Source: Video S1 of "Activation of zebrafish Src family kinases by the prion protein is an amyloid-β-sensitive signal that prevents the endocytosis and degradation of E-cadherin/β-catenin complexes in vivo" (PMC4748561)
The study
The authors lower or raise prion protein (PrP) levels in early zebrafish embryos by injecting morpholinos (knockdown) or mRNA (overexpression) at the one- to four-cell stage, and examine cell adhesion, signalling and embryo shape during gastrulation.

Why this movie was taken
It accompanies the description of PrP-overexpressing embryos, allowing live comparison with a control and a knockdown embryo. Three whole live embryos are filmed side by side in transmitted light: control (left), PrP-1 morphant, i.e. knockdown of zebrafish PrP-1 (centre), and embryo overexpressing mouse PrP (right). There is no fluorescent reporter; the PrP-1 morpholinos used in the study carry a red lissamine tag, which probably explains the reddish tint of the centre embryo. The time-lapse covers 6 to 9 hours post-fertilisation (hpf). No clock or scale bar is visible in the two frames seen; the frame interval is not stated, and many frames are duplicates (about 134 distinct of 650).

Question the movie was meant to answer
How does the shape of each embryo change between 6 and 9 hpf, and do the three differ?

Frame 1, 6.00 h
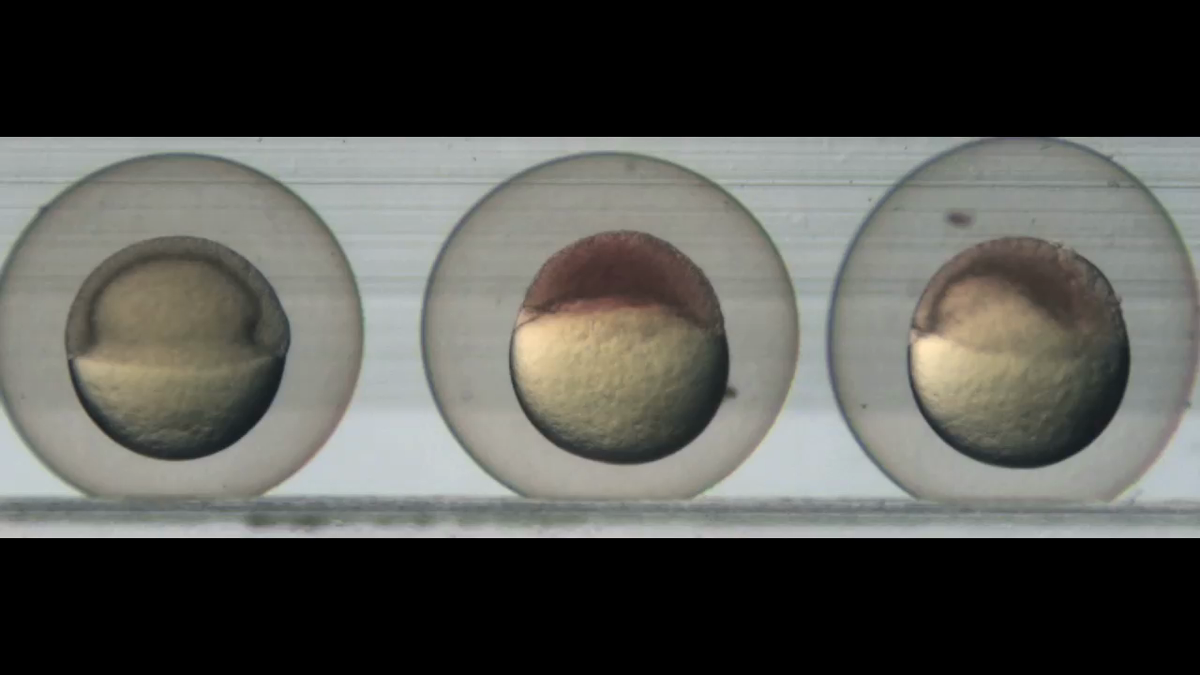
Each embryo is a cap of blastoderm cells on a single large yolk cell, inside its chorion, at an age when gastrulation should already be under way. In normal zebrafish, deep cells intercalate radially and thin the cap, while the enveloping layer and the yolk syncytial layer spread with it toward the vegetal pole (epiboly). Microtubules and a contractile actomyosin ring in the yolk cell help to drive this spreading. Deep cells need E-cadherin contacts strong enough to transmit force yet dynamic enough to exchange neighbours. PrP, a GPI-anchored surface protein, is proposed to tune that adhesion and Src-family kinase signalling, so this experiment asks what too little or too much does.

The control has reached roughly 50% epiboly: its yolk bulges high into a blastoderm that is thin at the animal pole, thickens toward a margin near the equator and bulges on one side, as expected of a germ ring and early shield. The PrP-1 morphant lags, its cells still piled in a thick cap over a shallowly domed yolk, with the margin well above the equator, as expected if radial intercalation is impaired. The mouse PrP embryo has domed, but lopsidedly: its blastoderm is thicker on one flank, where the surface looks rough and a few small pale clumps already protrude. In other work most embryos overexpressing mouse PrP show such asymmetric epiboly at 6 hpf (PMC3729945), though a tilted embryo could exaggerate it here.

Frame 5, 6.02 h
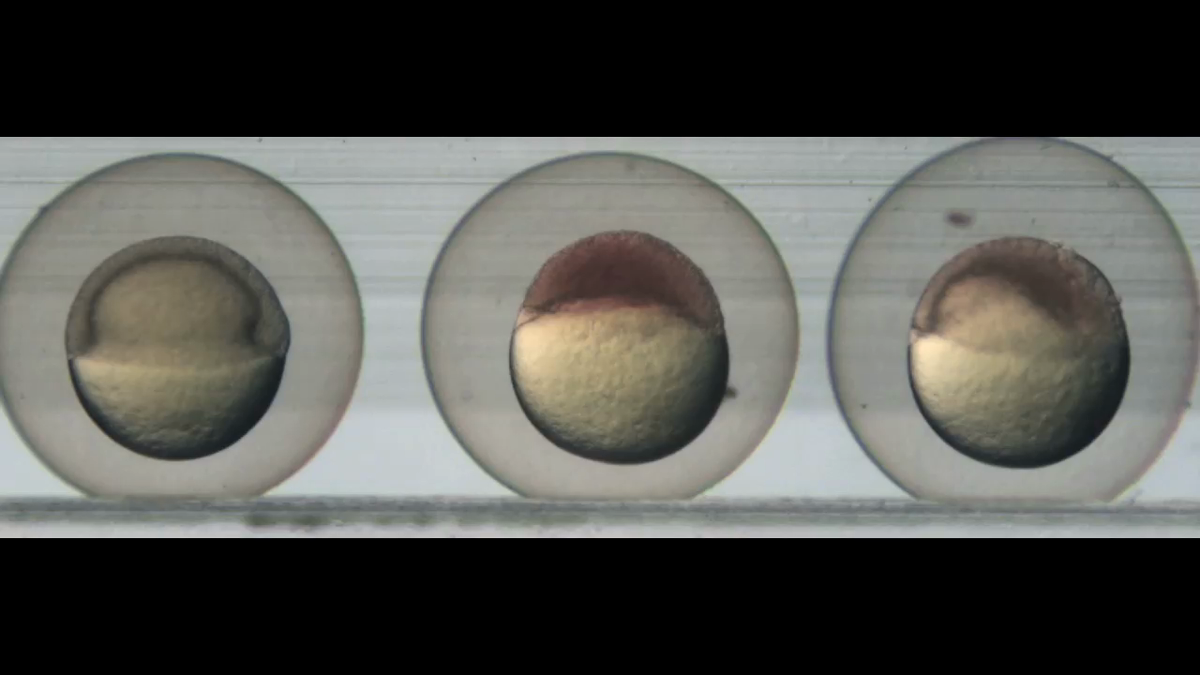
None of the three embryos changes here, and none could be seen to, because this is still the same picture repeated. The control's blastoderm margin stays near the equator, the PrP-1 morphant keeps its thick cap over a shallow yolk dome, and the mouse PrP embryo keeps its lopsided blastoderm with the rough flank.

This does not mean epiboly has stopped. In normal embryos the margin advances only a few micrometres per minute at most, and it slows around 50% epiboly while internalisation and shield formation begin. What the view does establish is that the embryos already differed at the start of filming, so altered PrP levels probably affected the tissue earlier, during doming and the first radial intercalation. Whether the morphant is delayed or arrested cannot be judged yet.

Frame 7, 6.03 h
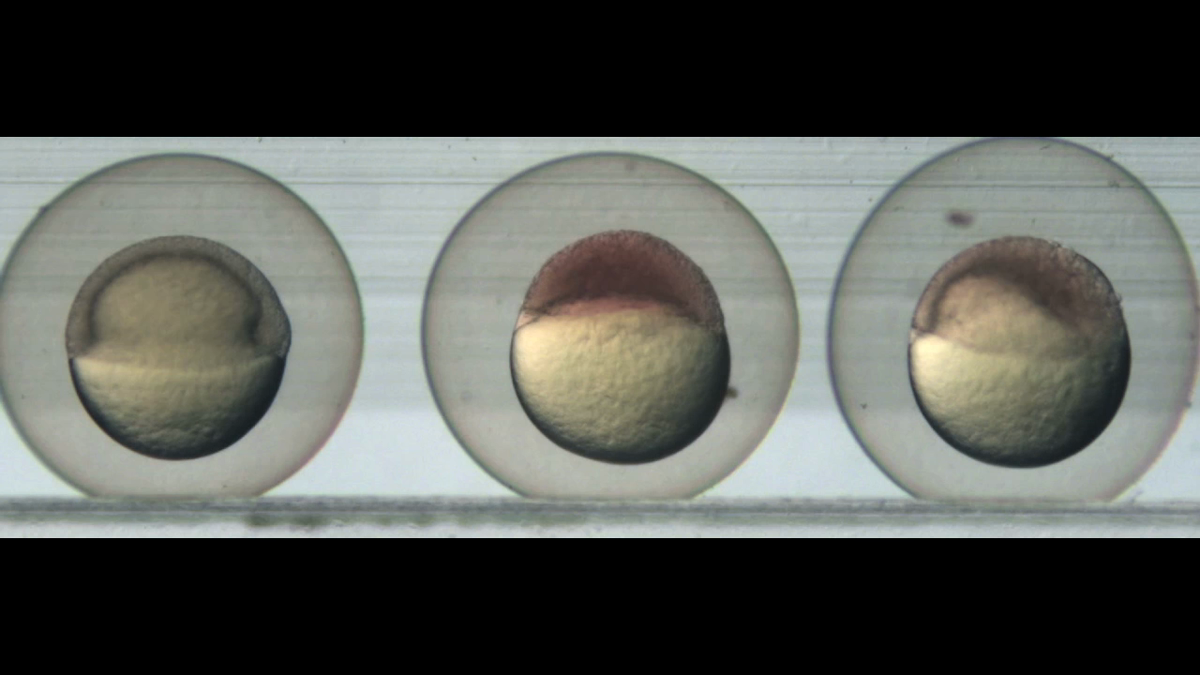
No embryo moves forward measurably in this further minute or so; any shift of the control's margin is within frame-to-frame flicker. The morphant's deep cells remain heaped above a shallow yolk dome, and the mouse PrP blastoderm is still thicker on its rough flank.

The control's blastoderm thickens from the animal pole toward the margin and bulges slightly beyond the yolk on one side. In normal embryos at this age, marginal cells internalise to form the germ ring and converge into the dorsal shield, so the control is probably in that phase. No cell is seen turning inward, however, and constriction by the yolk cell's actomyosin at the margin could also produce such a bulge. The morphant shows no comparable collar near the equator, consistent with delayed epiboly.

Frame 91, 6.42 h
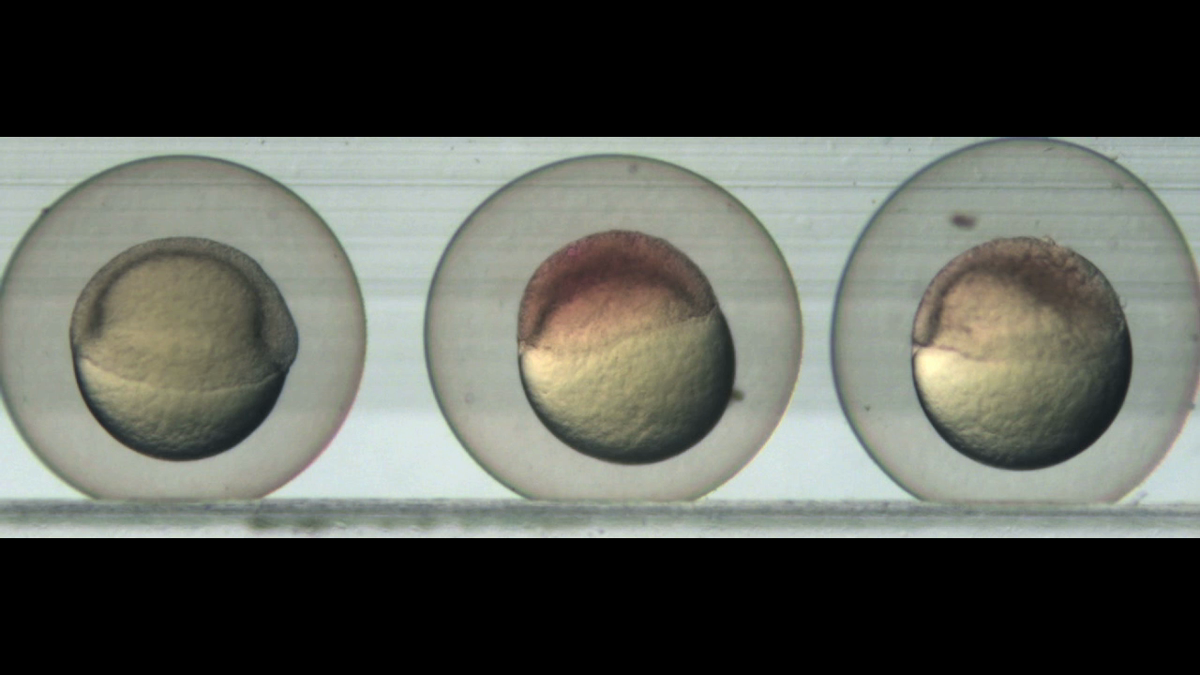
The morphant is now doming, so its epiboly is delayed rather than arrested. Its yolk pushes steadily up into the blastoderm and the thick cap thins into a deeper cup, the shape change that radial intercalation and yolk-cell remodelling produce in normal embryos about two hours earlier. Its margin descends on one side and rises on the other because the whole embryo turns by about 13 degrees: the surface textures of cap and yolk rotate together. With that turn discounted, the margin stays nearly level and its vegetal advance is small. Deep cells with reduced PrP-1 can therefore still rearrange, but probably too slowly.

The control's blastoderm edge has moved past the equator on the side facing us, and its one-sided marginal bulge has grown. Continued growth favours convergence and internalisation at a forming shield over uniform yolk constriction, though no inward-moving cells are resolved.

The mouse PrP embryo's margin advances only slightly, and it stays lopsided. The small clumps that projected from its rough surface from the start persist, and one on the flank swells into a clear, rounded bleb. They are possibly poorly attached or dying cells, suggesting local loss of surface integrity.

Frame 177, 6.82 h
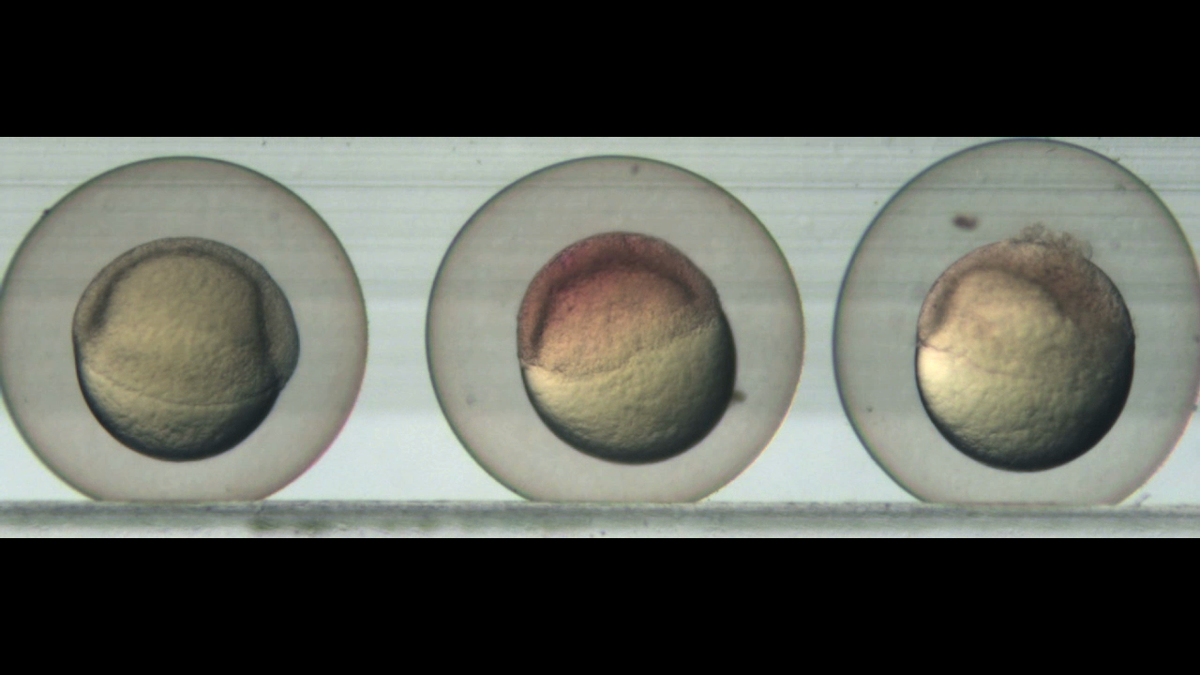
The mouse PrP embryo is losing cells from its surface while its blastoderm keeps spreading. The few clumps near the animal pole build steadily into a heap of rounded cells outside the embryo, so shedding now looks likelier than a merely rough surface. This fits a local failure of the enveloping layer or of deep-cell adhesion; death followed by extrusion, or injection damage, could look the same. Meanwhile the yolk dome broadens, the thick mass shifts down the rough flank, and the margin advances slightly, so the loss has not stopped epiboly.

In the morphant, the yolk dome rises further, the cap over it thins, and the margin facing us descends. This supports delayed but continuing radial intercalation and epiboly.

The control's margin moves farther past the equator. Its pointed marginal bulge becomes a smoother, longer thickening along that flank, as expected if a shield is extending, though internalising cells remain unresolved.

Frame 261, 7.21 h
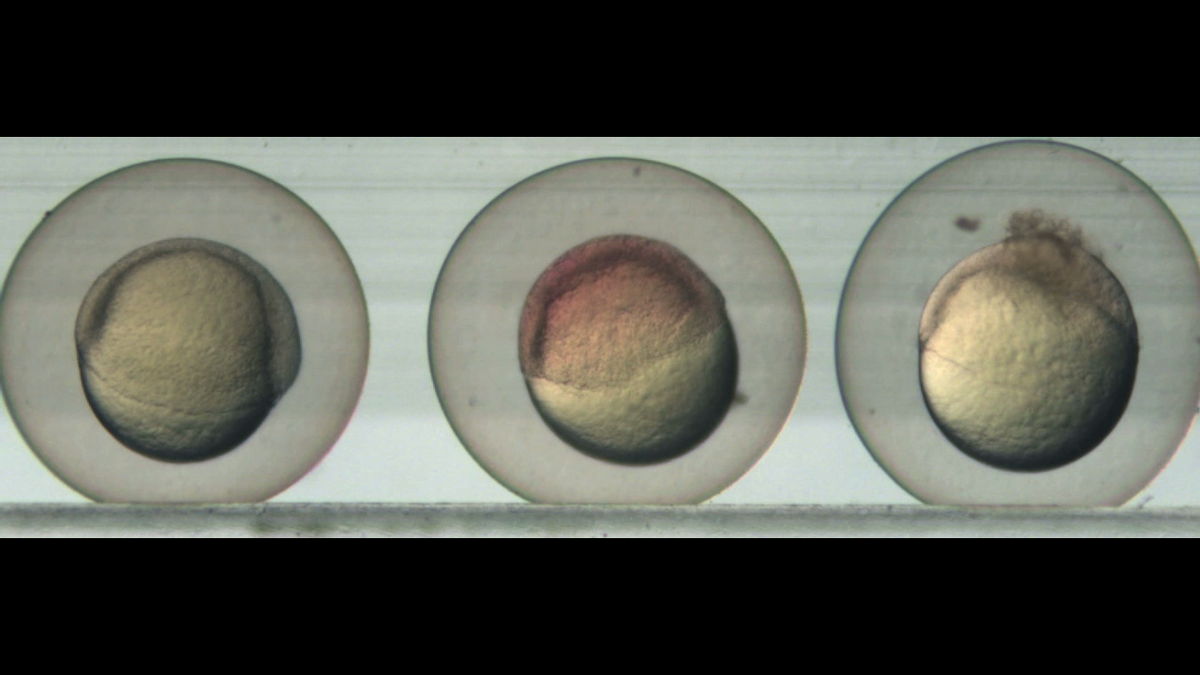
The mouse PrP embryo's blastoderm is failing: its deep cells withdraw from the rough flank and gather under the animal pole. The thick mass on that flank first thins, then clears faster in the last ten minutes or so, leaving yolk visible where cells had been. The shed heap then grows and darkens, and a dark patch appears in the tissue beneath it, probably dense or dying cells. The thin line at the margin facing us barely moves, so the deep cells may be pulling away from the surface layer and yolk cell. Lost cohesion with recoil under tension would look like this, but so could cell death after injection damage. The yolk surface turns by only a degree or two meanwhile, so rotation does not explain the cleared flank. Epiboly, which was still advancing on the facing side, now stalls.

The morphant's margin descends a little on both sides, more than its turn of 1 to 2 degrees can explain. The control's margin also creeps vegetally, and its flank thickening lengthens with it, consistent with shield extension.

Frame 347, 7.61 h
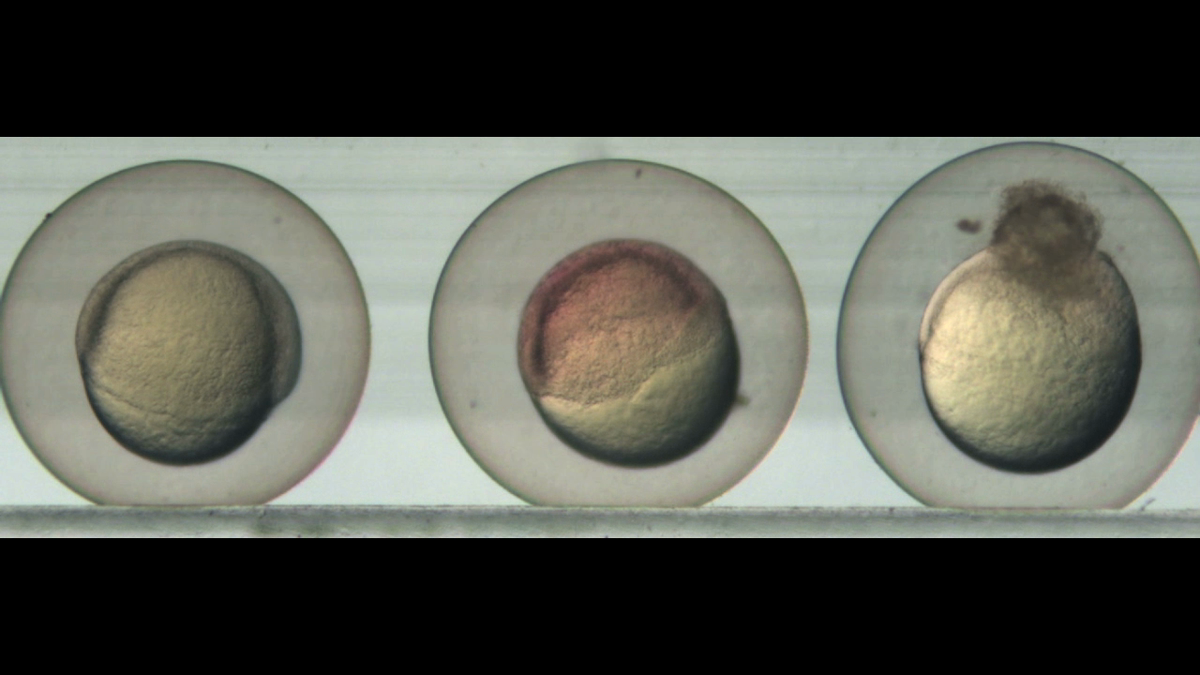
The mouse PrP embryo is expelling its blastoderm through its surface near the animal pole. The low heap grows into a large, dark, narrow-necked mass that rises fastest in the first ten minutes or so and about a third more slowly afterward. It is continuous with the dark tissue beneath, while the yolk broadens into the space the blastoderm vacates, so extrusion of a clump through a breach now fits better than the earlier idea of shedding individual cells. The fine line that marked the blastoderm margin on the side facing us shortens and fades from view, so the spreading edge itself is probably coming apart. Tension in the enveloping layer and yolk cortex probably squeezes the cells out. The clump stays largely together, so cell-cell adhesion is not wholly lost; failed attachment to the covering layer or yolk, or excess deep-cell cohesion, could both contribute. Death or injection damage remains possible. The yolk cell does not visibly burst, and a thin layer persists on the opposite flank.

The morphant's margin descends, but unevenly, leaving a step on the side facing us; deep cells there probably advance at different rates. The embryo turns about another 5 degrees, so the overall slant of the margin is tilt. The control's margin creeps vegetally, its flank thickening little changed.

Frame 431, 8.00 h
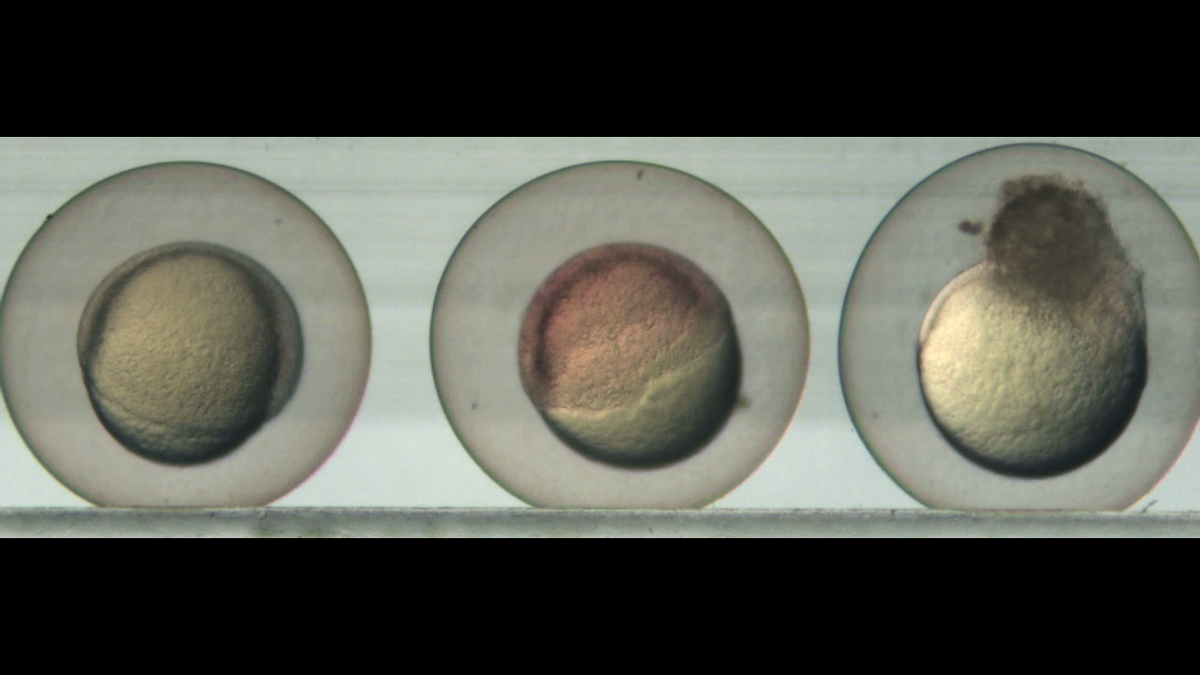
The mouse PrP embryo is no longer simply pushing a clump out through a narrow neck; the failure is spreading onto its adjoining shoulder. The clump rises only a little more but keeps broadening, its dark outline gaining about a quarter in area, and it stays attached. Pale, loose tissue beside it swells gradually, then bulges faster in the last few minutes until it joins the clump's outline. The breach in the enveloping layer may be widening as deep cells are squeezed toward it, or that layer may be lifting off the yolk cell; fluid or dying cells beneath it would look similar. The yolk cell still keeps its outline, so its cortex has not visibly ruptured, and the thin layer on the opposite flank holds.

The morphant's margin descends mainly on the side away from the step, which persists, so its epiboly continues but remains uneven. The control's margin also creeps vegetally, leaving a smaller yolk cap uncovered, and its flank thickening becomes slightly longer and smoother, consistent with continued epiboly and axis extension.

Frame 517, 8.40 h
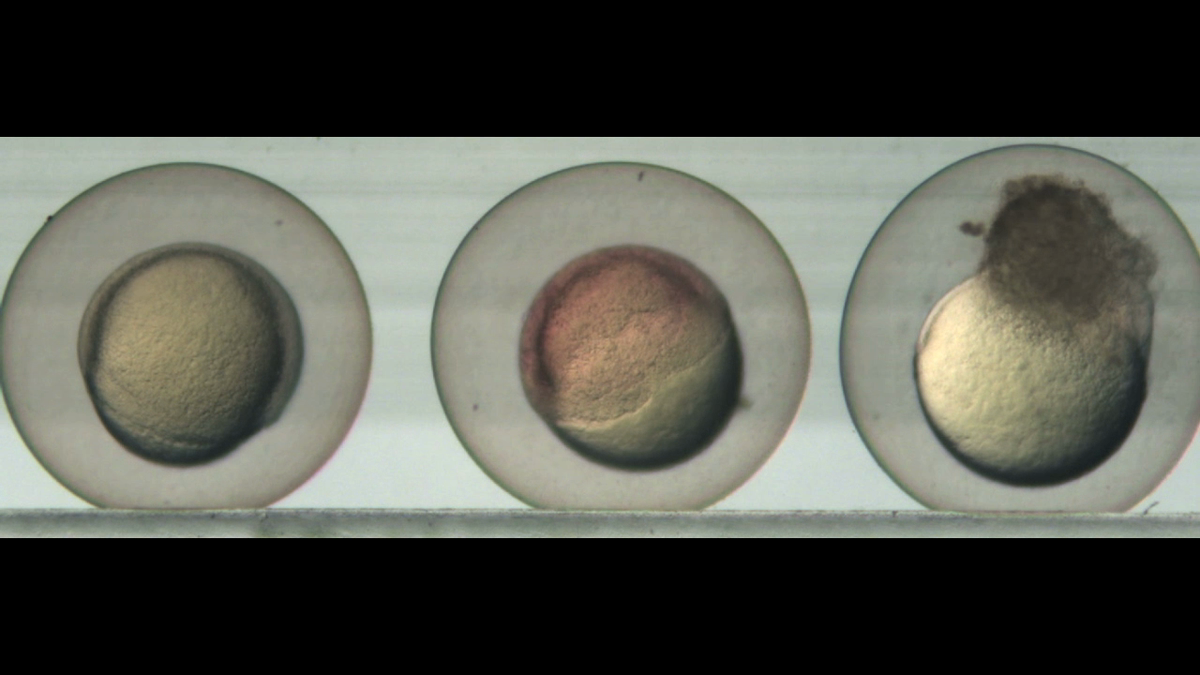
The mouse PrP embryo keeps losing its blastoderm, now mainly through the shoulder. The attached clump gains no height, but loose tissue beside it darkens and swells outward until the two form one broad mass. Below it, the yolk settles slightly and rounds away, leaving a thin, nearly straight film bridging the shoulder and lower flank. That film is probably enveloping layer or yolk membrane held taut as it detaches, so lifting now looks at least as important as a widening breach. A small dark spot forms on this flank, perhaps dying cells. The yolk cell still has not visibly burst.

The morphant's step smooths into a slanting arc as the part of the margin behind it catches up, so local delay, rather than a fixed block, can explain the step. The whole embryo turns by another 4 to 5 degrees in the same direction as before. This lifts the highest part of the margin about as fast as it spreads, so that part seems to stand still although it advances relative to the embryo's own axis. The control's margin closes farther around the vegetal yolk, consistent with coordinated epiboly; its flank thickening changes little.

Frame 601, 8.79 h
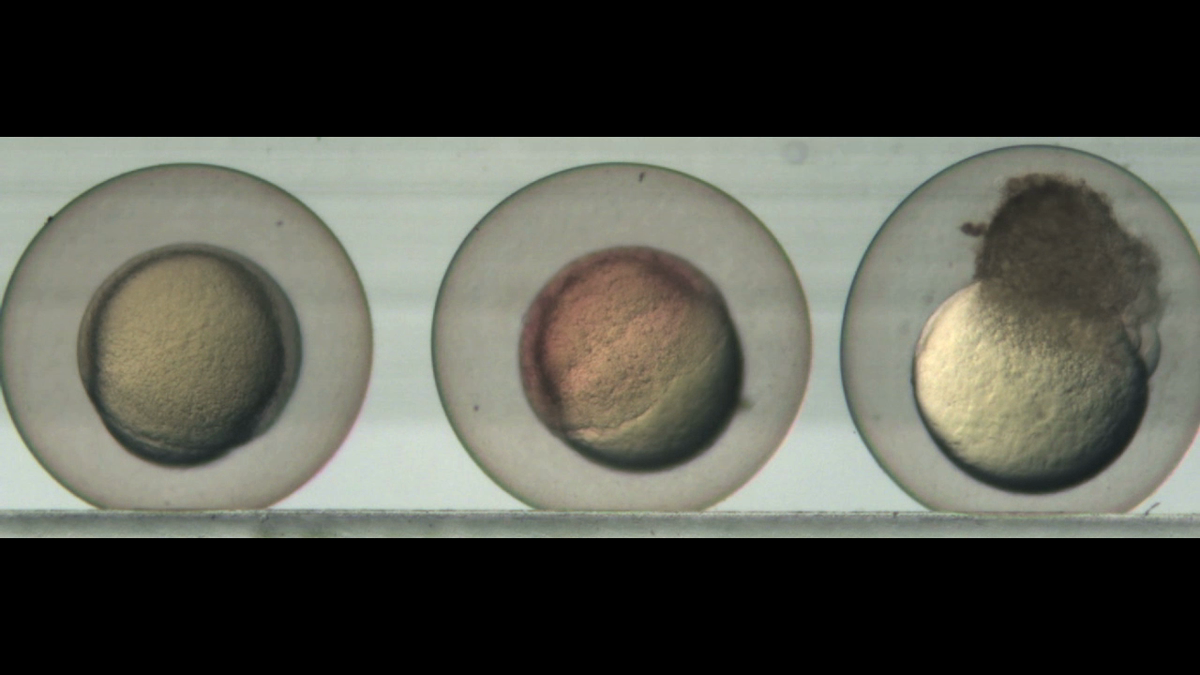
The mouse PrP embryo's loose covering film balloons into clear, rounded blisters on the lower flank as the yolk cell rounds up beneath the lost blastoderm. The film first bows outward. Its upper edge then draws down from the shoulder while its lower edge stays anchored to the yolk, so the lobes end up shorter, rounder and below the shoulder. The attachment that yields is therefore on the shoulder side, beside the expelled tissue. Recoil of a film still held at its lower edge would explain this, but fluid filling blebs of enveloping layer or yolk membrane would look similar. The yolk settles slightly and its outline becomes smoother and rounder, probably because cortical tension is no longer opposed by attached tissue. The expelled clump barely grows, so bulk extrusion has largely stalled, and the yolk cell still has not visibly burst.

The morphant's margin descends farther while the embryo turns about another 5 degrees. Measured against the embryo's own axis, the margin is nearly even, so epiboly is slow, and its slant on view comes mostly from tilt. The control's margin creeps closer around the vegetal yolk, while its flank thickening becomes slightly slimmer and smoother, consistent with axis extension.

